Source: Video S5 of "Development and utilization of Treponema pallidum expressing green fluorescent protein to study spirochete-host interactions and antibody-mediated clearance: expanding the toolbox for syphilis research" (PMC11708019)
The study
The authors engineer the syphilis spirochete Treponema pallidum subsp. pallidum (TPA, Nichols strain) to express GFP, compare it with its unmodified parent in culture and in rabbits, and use it to study interactions with host cells and antibodies.

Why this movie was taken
It is the wild-type (WT) comparison for a matching movie of the GFP strain. Rabbits were inoculated in the testes with WT or GFP-expressing TPA, and the bacteria were harvested at peak orchitis (testis inflammation) into culture medium with rabbit serum. This file shows WT TPA, which carries no GFP or other stated marker. The caption says epifluorescence, but the bacteria look bright on dark grey and the paper counts treponemes by darkfield, so the imaging mode is unsure. Single greyscale field; 337 frames. Frame interval, scale and which rabbit passage are not stated.

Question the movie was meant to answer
Do wild-type treponemes harvested from infected rabbit testes move, and if so, how?

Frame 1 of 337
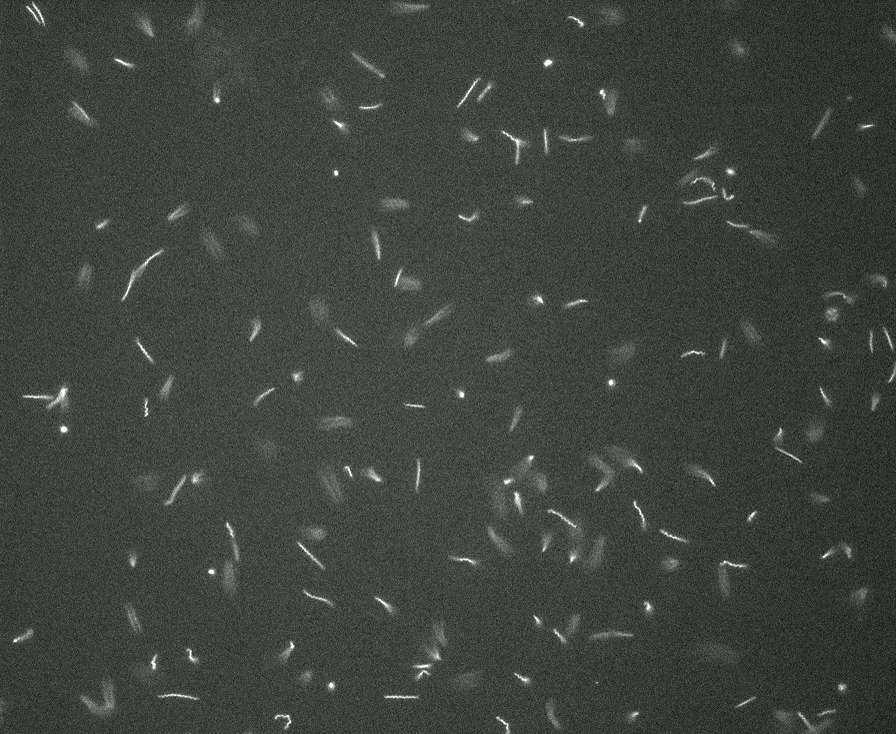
The suspension is a dense, dispersed population of *Treponema pallidum*, captioned as wild-type cells freed from inflamed rabbit testis into serum-containing medium. What gives the signal is uncertain: no GFP or other marker is stated, yet the caption says epifluorescence. The strain is uncertain too, because this same footage, tinted, also appears in the supplement as Video S2, captioned as the kanamycin-resistant strain. Work on spirochetes shows long, flexible, wavy cells driven from inside: flagella anchored near each pole run between the outer membrane and the peptidoglycan-covered cell body. Their ion-driven motors turn the filaments beneath the outer membrane, so the cell rolls and undulates [PMC7225975]. Some treponemes cannot swim in plain medium but travel in gel-like polymer, which offers more grip [PMC7225975]. The movie asks whether harvested cells still run this machinery, giving a baseline for the GFP strain.

Most treponemes lie singly at many orientations and depths. The best-focused cells show fine waves along their length, so the spirochete shape has survived harvest. Some are nearly straight, while others bend, hook or loop, showing a flexible body. A few touch or cross, perhaps only in projection, and compact dots may be cells seen end-on or tissue particles. Bends alone cannot prove active motility; later frames must separate self-driven flexing from Brownian tumbling and flow.

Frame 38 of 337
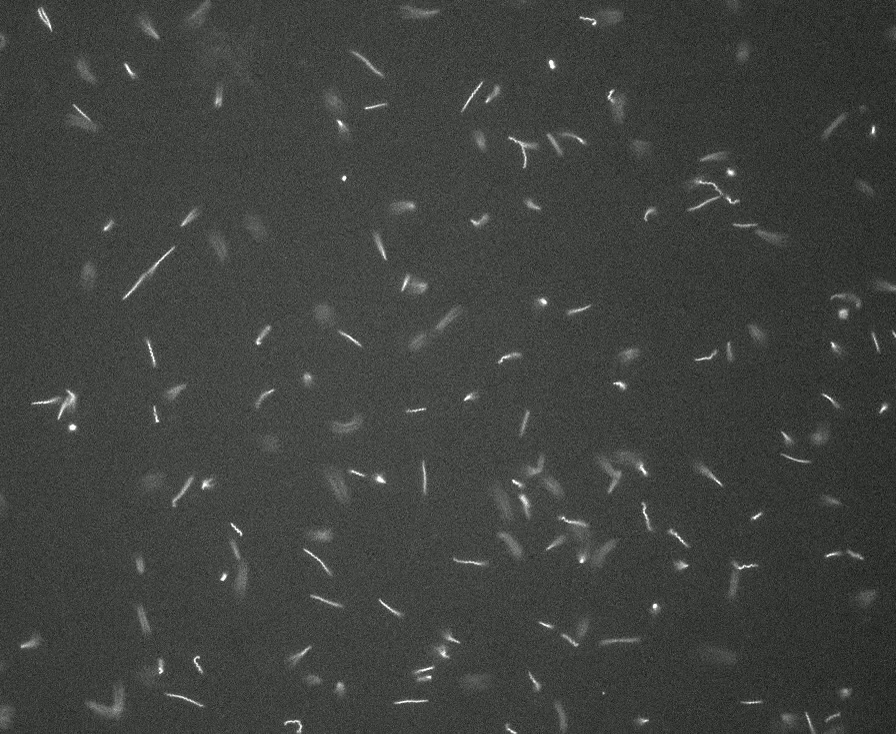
The treponemes are bending and straightening in place, with little sign of swimming. Nearly all neighbours, including compact particles that never change shape, shift the same short distance in the same direction, so most of the displacement is probably fluid or stage drift. Shape changes differ from cell to cell: one lower-field cell arches and flattens again, another bows, straightens and bows once more, and a looped cell in the upper-right cluster opens out.

Repeated, unsynchronised bending in both directions fits periplasmic flagella turning against a flexible cell body, probably with changes in motor direction or balance between the two poles. Thermal bending and rolling of a curved cell could contribute, and without a frame interval the beat rate is unknown. Low-viscosity medium would offer little grip for turning this work into travel.

Two compact spots have opened into short rods, supporting the idea that some were cells seen end-on. The long upper-left form straightens from a kink; it could be two cells end to end or one nearing division.

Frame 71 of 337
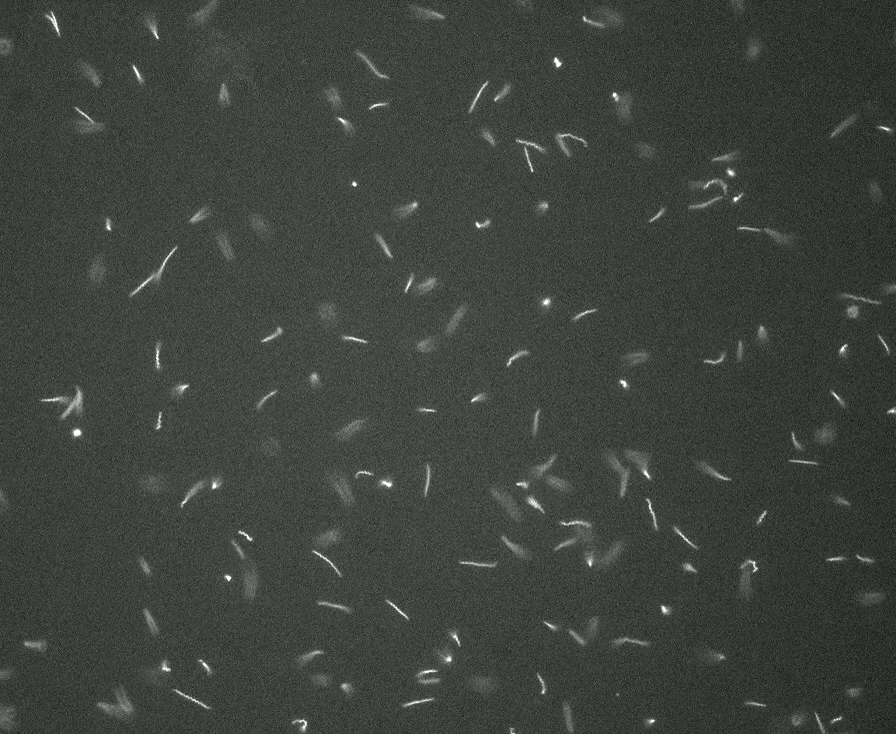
The treponemes keep flexing without getting anywhere: over these frames no clear cell outruns its neighbours, and most cells and particles creep slowly the same way, as expected of drift. The most telling event is a cell near the right edge. It holds an arch for about ten frames, then flips to a deep U within about three, passing through a shallow S, before flattening into a rod. A bend that is held and then suddenly reversed is hard to get from Brownian motion alone; flagellar motors changing direction or balance would do it, although a fast roll of a curved cell could look similar.

One wavy cell at lower right arches, partly relaxes, then curls into a tight hook. A short cell above it bends one way, then the other, straightens and bends back, out of step with both. Fine waves remain visible on several bending cells, so the larger bend adds to the basic wave shape rather than replacing it.

The long upper-left form kinks again at about its midpoint. A recurring hinge there strengthens the case for two linked cells or a late division stage, though separation is not seen.

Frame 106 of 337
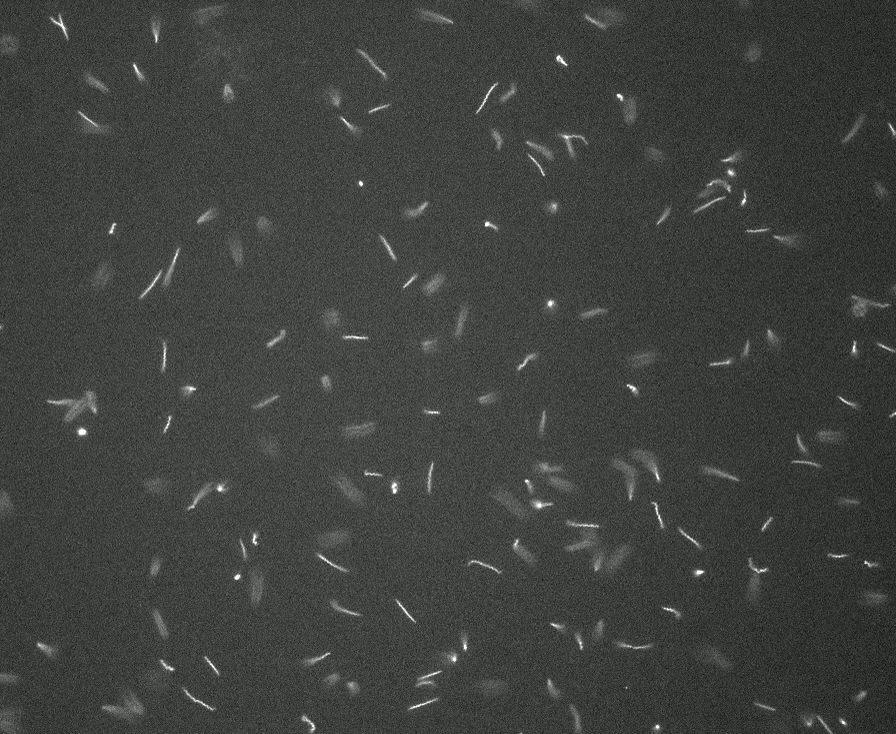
The treponemes are still spending their flagellar work on bending rather than travel, and no cell clearly outpaces the small shared drift that also carries the compact particles. One mid-field cell starts as a simple arch, straightens, bows the other way and ends as a shallow S. Opposite bends in one body suggest its two halves are being driven differently, as expected if the polar motor sets act semi-independently, though a rolling wavy cell could look similar.

Bending is uneven in time. A lower-centre cell stays nearly straight for about half the interval, then arches, while a neighbour to its right goes from a slight arch through straight to a sag. A small cell nearby flips its hooked end up, then mostly straightens.

The long upper-left form now looks like two offset rods lying partly side by side. This favours two adjacent or loosely attached cells over one dividing cell, although completed separation cannot be excluded.

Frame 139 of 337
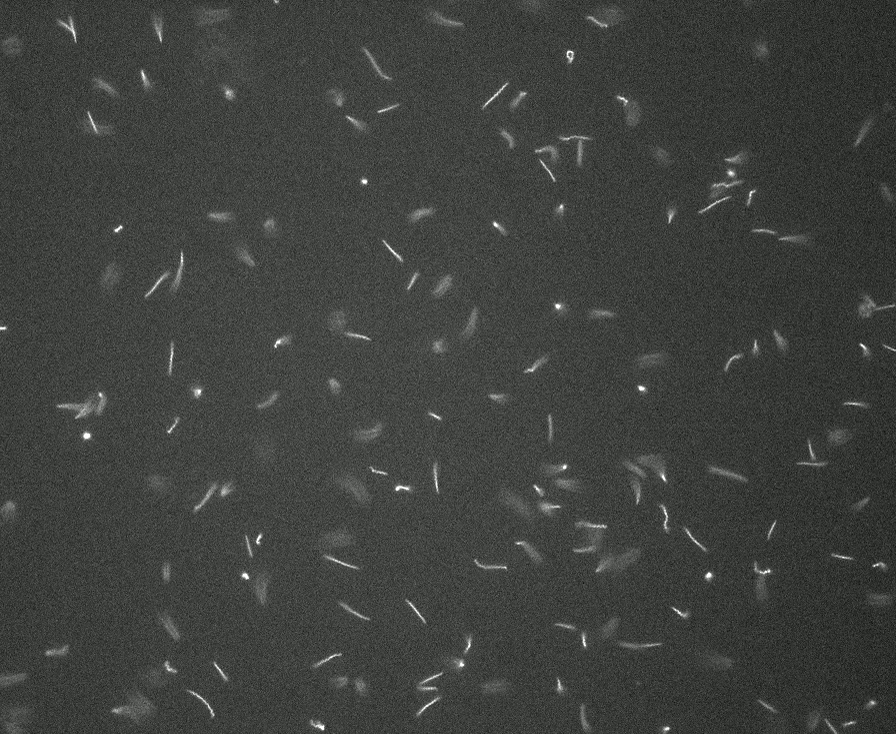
The treponemes still flex in place without clear swimming beyond the shared drift, but one cell now shows how a bend reverses. This lower-centre cell starts as an arch, passes through a shallow S, and then sags with one end hooked up. A rigid, planar arch rolling over should look straight midway, so the S favours the two halves changing curvature at different times. Unequal torque from the polar motor sets could do this, although rolling of a non-planar body remains possible. A longer cell below and to its right goes from sag to arch and back nearly to straight, out of step with it. Near the lower left, a long cell flips from a sag to an arch early in the interval and then holds the arch, so bends can be maintained as well as reversed.

Near the top, a short, bright rod becomes a small ring. The rod is only slightly longer than the ring is wide and gives about the same total light, so the cell was probably curled already and has turned to face the viewer. A compact mid-field spot opens through a bent form into a short rod, so it was probably a curled or end-on cell rather than debris. The two upper-left rods stay distinct and curve differently, further favouring two cells.

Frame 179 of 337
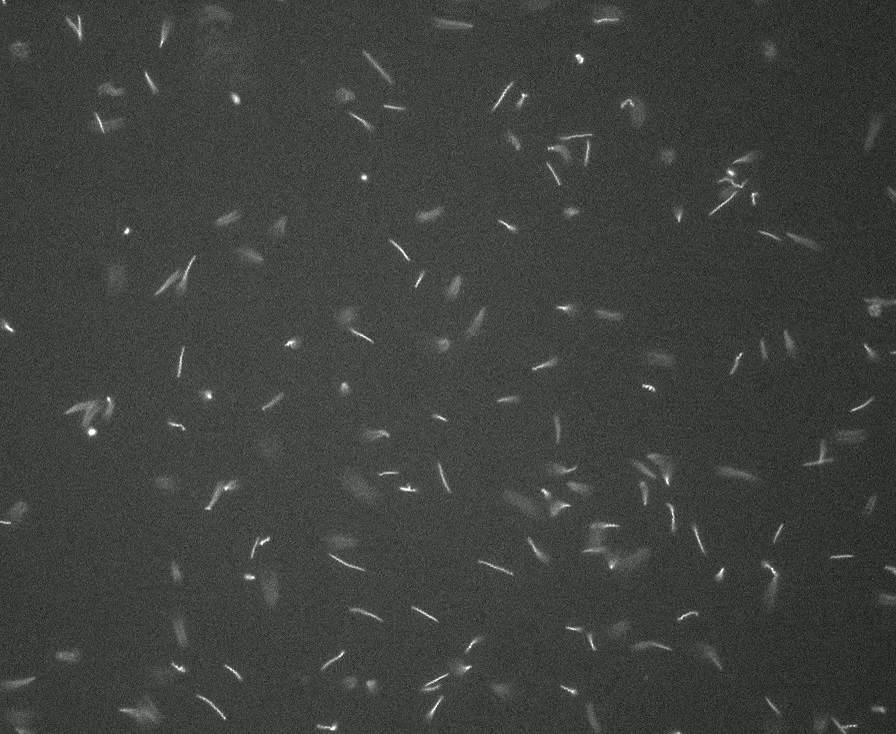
The treponemes go on flexing without progressive swimming, and their bends can form and relax quickly. The long lower-right cell folds into a sharp V, is nearly straight again within a few frames, and then bows gently the opposite way. A smaller cell above it swings steadily round while passing from a rod through a sag to a shallow S, so turning and bending are combined. By contrast, a cell near the right edge mainly tilts, with little bending, which Brownian or flow-driven rotation could explain.

The ring-shaped cell near the top narrows into a short, bright rod and then looks compact. The rod is about as long as the ring is wide, whereas an uncurled cell would be roughly three times longer, so the ring has probably turned edge-on without opening. In other work, ring-shaped *T. pallidum* with the two ends joined are common both in culture and fresh from rabbit tissue [PMC6020297]. A bright mid-right spot becomes a short body with distinct waves, confirming a spirochete that had been foreshortened or curled.

One compact particle in the upper field, which drifted with the rest earlier, hardly moves while its neighbours drift on. Brownian wandering against a slow drift could produce such a pause, so it does not settle whether fluid or stage is moving.

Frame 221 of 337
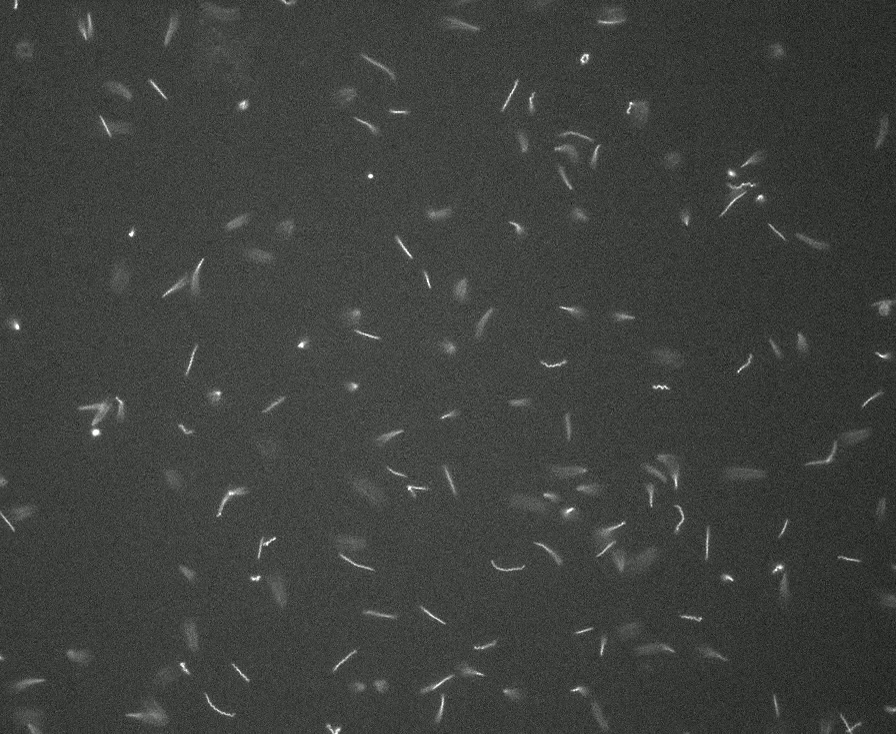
The treponemes are still bending without clear swimming, and several now curve deeply while keeping their fine waves. A lower-centre cell goes from nearly straight to an arch, then reverses into a deep U, and a lower-right cell, after a shallow curve, progressively folds into a hook. Flagella turning against the flexible cell body could curve it this way without erasing the wave. A nearby thin rod turns upright with little bending, which passive rotation could explain.

The wavy mid-right cell straightens into a short, sharp zigzag. Its turns are all in focus, so foreshortening is less likely than a short or tightly coiled body.

Near the top, the compact former ring shows its open ring again and keeps it for most of the interval. Reappearance at the same size fits one lasting curl seen from changing angles, though whether torque, joined ends or injury maintains it is unknown.

Drift still carries most cells the same way, while a bright spot in the upper-right cluster stays put. The spot could be stuck to the glass with fluid flowing past, or be dirt in the optics, so it cannot settle the cause of drift alone.

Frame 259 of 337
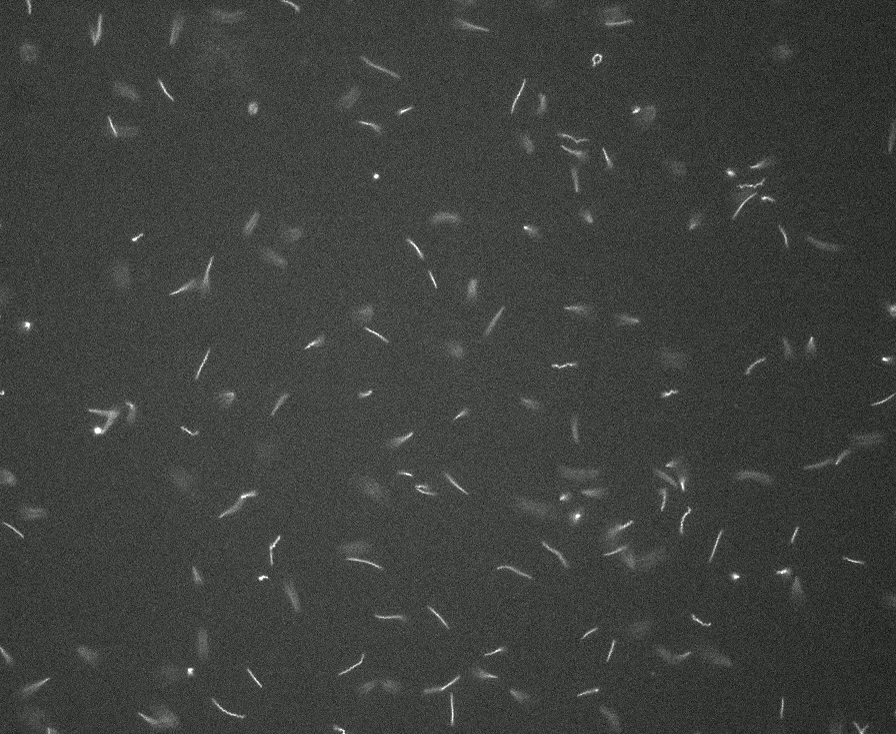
The treponemes are still flexing without clear swimming, and the deepest bends prove reversible. The lower-centre cell relaxes from its U, passes through a shallow S and ends as an arch. This resembles the earlier arch-to-sag reversal run the other way, again as if its two halves change curvature out of step, probably through unequal torque from the polar flagella. In the middle of the field, a hooked cell straightens, then refolds one end into a narrow hairpin, so bending can be confined to part of the body.

The ring near the top persists, but a short tail now projects from it. That suggests a cell curled past its own end rather than a sealed loop; what maintains it remains unknown.

The long lower-right cell goes from arch to sag, nearly straightens, and sags again as one continuous body, with one end sharper than the other because it lies at a slant in depth. A second, blurred cell lies beyond its sharper end with a clear gap between them, so the bends belong to a single cell and not to a hinge between two.

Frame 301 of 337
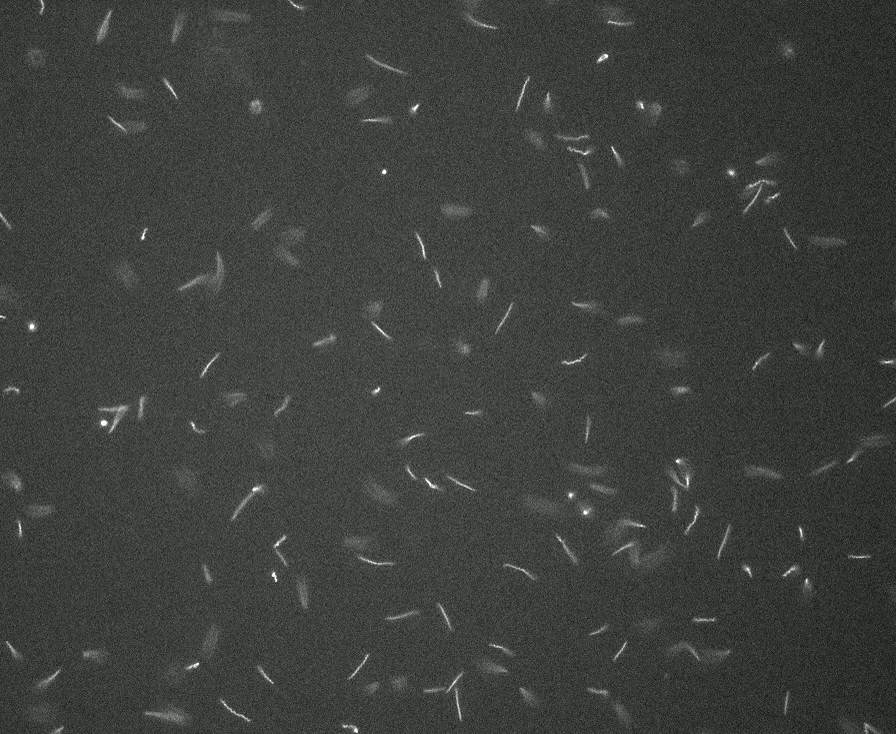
The treponemes are still turning flagellar work into bending rather than travel, and the lower-centre cell repeats its bending cycle. It goes from arch through nearly straight to sag, then back through straight to arch, as it has done since about frame 110, with a sag roughly every 40 to 65 frames. Such regular alternation argues for a driven process, either opposing torque from the polar flagella or active rolling of a curved cell. A longer neighbour on its left also reverses from arch to sag but ends still sagging, so the two are not locked to a common flow. At lower left, a long cell leaves a sag it had held for about 70 frames, flips to an arch and returns, so the same machinery can also hold a bend.

Just to the right of the lower-centre cell, another folds from a shallow S into a deep hook, then straightens. The mid-field hairpin narrows and becomes a short wavy rod, though an edge-on view could hide a remaining fold.

The ring near the top lasts most of the interval, then narrows to a compact bright form; it may be turning edge-on rather than uncurling. A bright spot at lower left becomes a short wavy rod, so it was a cell seen end-on or curled. Displacement otherwise remains shared drift.

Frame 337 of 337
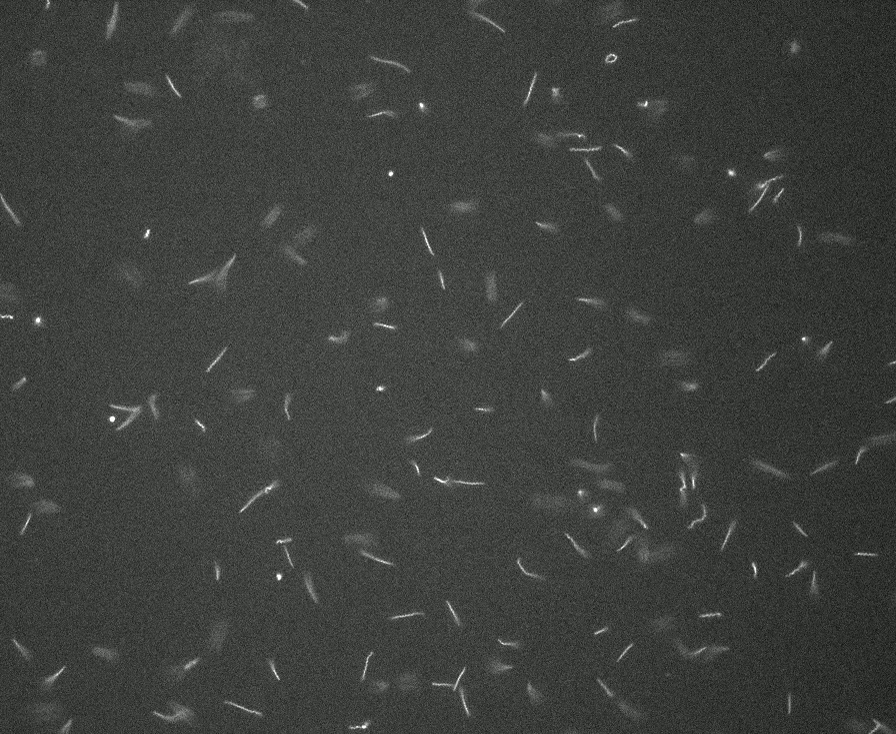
The treponemes end the movie as they began, flexing without clear swimming, and the lower-centre cell reverses once more. It deepens its arch, mostly at one end, straightens, then sags with that same end turned up. A cell just above it goes from rod to deep hook and back to rod, on its own schedule. Such repeated, unsynchronised bending fits flagellar motors still working after harvest, though rolling of a curved body could add to it.

The ring near the top reopens almost at once and stays open, so its earlier compact form was probably an edge-on view rather than uncurling. Two mid-field cells come nearly end to end, but contact could be only projection.

The cells have dimmed steadily since the first frame, as a bleaching fluorophore would, which supports the epifluorescence caption over darkfield, although lamp or focus change could contribute; the fluorophore is not stated. Thus the treponemes probably remain motile by flexing, while their displacement, about two cell lengths in all, is mostly shared drift. Without a killed-cell control, scale or frame interval, the active share and beat rate remain unmeasured.

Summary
*T. pallidum* cells are thin, wavy and flexible. Work on spirochetes shows that flagella anchored near both poles turn inside the periplasm against the cell body, so that the cell rolls, undulates and bends [PMC7225975]. The frame interval is unknown, so times are frame numbers. From frame 1 to 337, most in-focus cells bent, straightened and re-bent, each on its own schedule, and many kept their fine waves. Of 44 well-focused cells followed throughout, 31 reversed their curvature at least twice. A right-edge cell flipped from arch to U between frames 48 and 51. A lower-centre cell alternated arch and sag to the end, roughly every 40 to 65 frames from about frame 110. A long lower-left cell reversed about every 18 frames at first, later holding single bends for 60 to 70 frames. Cells and compact particles shared a slow drift of about two cell lengths. Drift differed between cells mainly along its own direction, as expected if fluid flows at different speeds at different depths. Across the drift, cells only wandered randomly. The cells therefore appear to spend flagellar work on flexing, as expected in fluid offering little grip.

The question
Partly. The harvested treponemes change shape repeatedly, and they probably do so actively. The best evidence is a bend held and then flipped in about three frames (48–51), reversal through an S (106–139), repeated arch–sag cycles in one cell (about 110–337), and neighbours that stay out of step. I saw no clear swimming: net displacement was mostly shared drift. Rotation about the long axis, expected from periplasmic flagella, could not be resolved, and it may underlie some of the regular alternation. Brownian motion may contribute, and there is no killed-cell control. Without scale or frame interval, neither speed nor beat rate can be given. The comparison has a further problem: the same footage, tinted, is also supplied as Video S2 and captioned as the kanamycin-resistant strain, so the caption alone does not secure that these are wild-type cells. The cells also fade steadily, as in the GFP movie, which suggests fluorescence, although no fluorophore is stated for wild type. Equality with the GFP strain cannot be judged from this movie.

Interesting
First, bends reverse in two ways: in regular alternation, or held for many frames and then flipped, sometimes through an S. In spirochete models the motors at the two ends must turn in opposite senses for the body to rotate; turning in the same sense only twists the cell [PMC7225975]. Held bends may be such a state. Confidence is moderate to low, because rolling of a non-planar cell could look similar. Fast three-dimensional imaging, with and without a proton-gradient uncoupler, would test this.

Second, a cell near the top showed a ring by frames 133–139, and again from about 187 to 337 apart from a narrow view near 295–301. Its rod-like phases are about as long as the ring is wide, so it probably stayed curled and turned edge-on. Rings with joined ends are common in this species, including fresh from rabbit tissue [PMC6020297]. The cause of the curl here is not known: torque, end adhesion or injury are possible. Viability dye, cryo-electron tomography and motor inhibition could separate these.

Third, the upper-left pair stays in contact throughout while opening from nearly end-to-end into a V, so a flexible link is probable: end adhesion, host material or incomplete division. The left-edge group is looser: two cells keep a V, a third comes away by about frame 150, and a bright particle slides past them. Tangled clusters are known from rabbit material [PMC6020297]. Membrane dye, gentle shear and enzyme treatment could test the link.

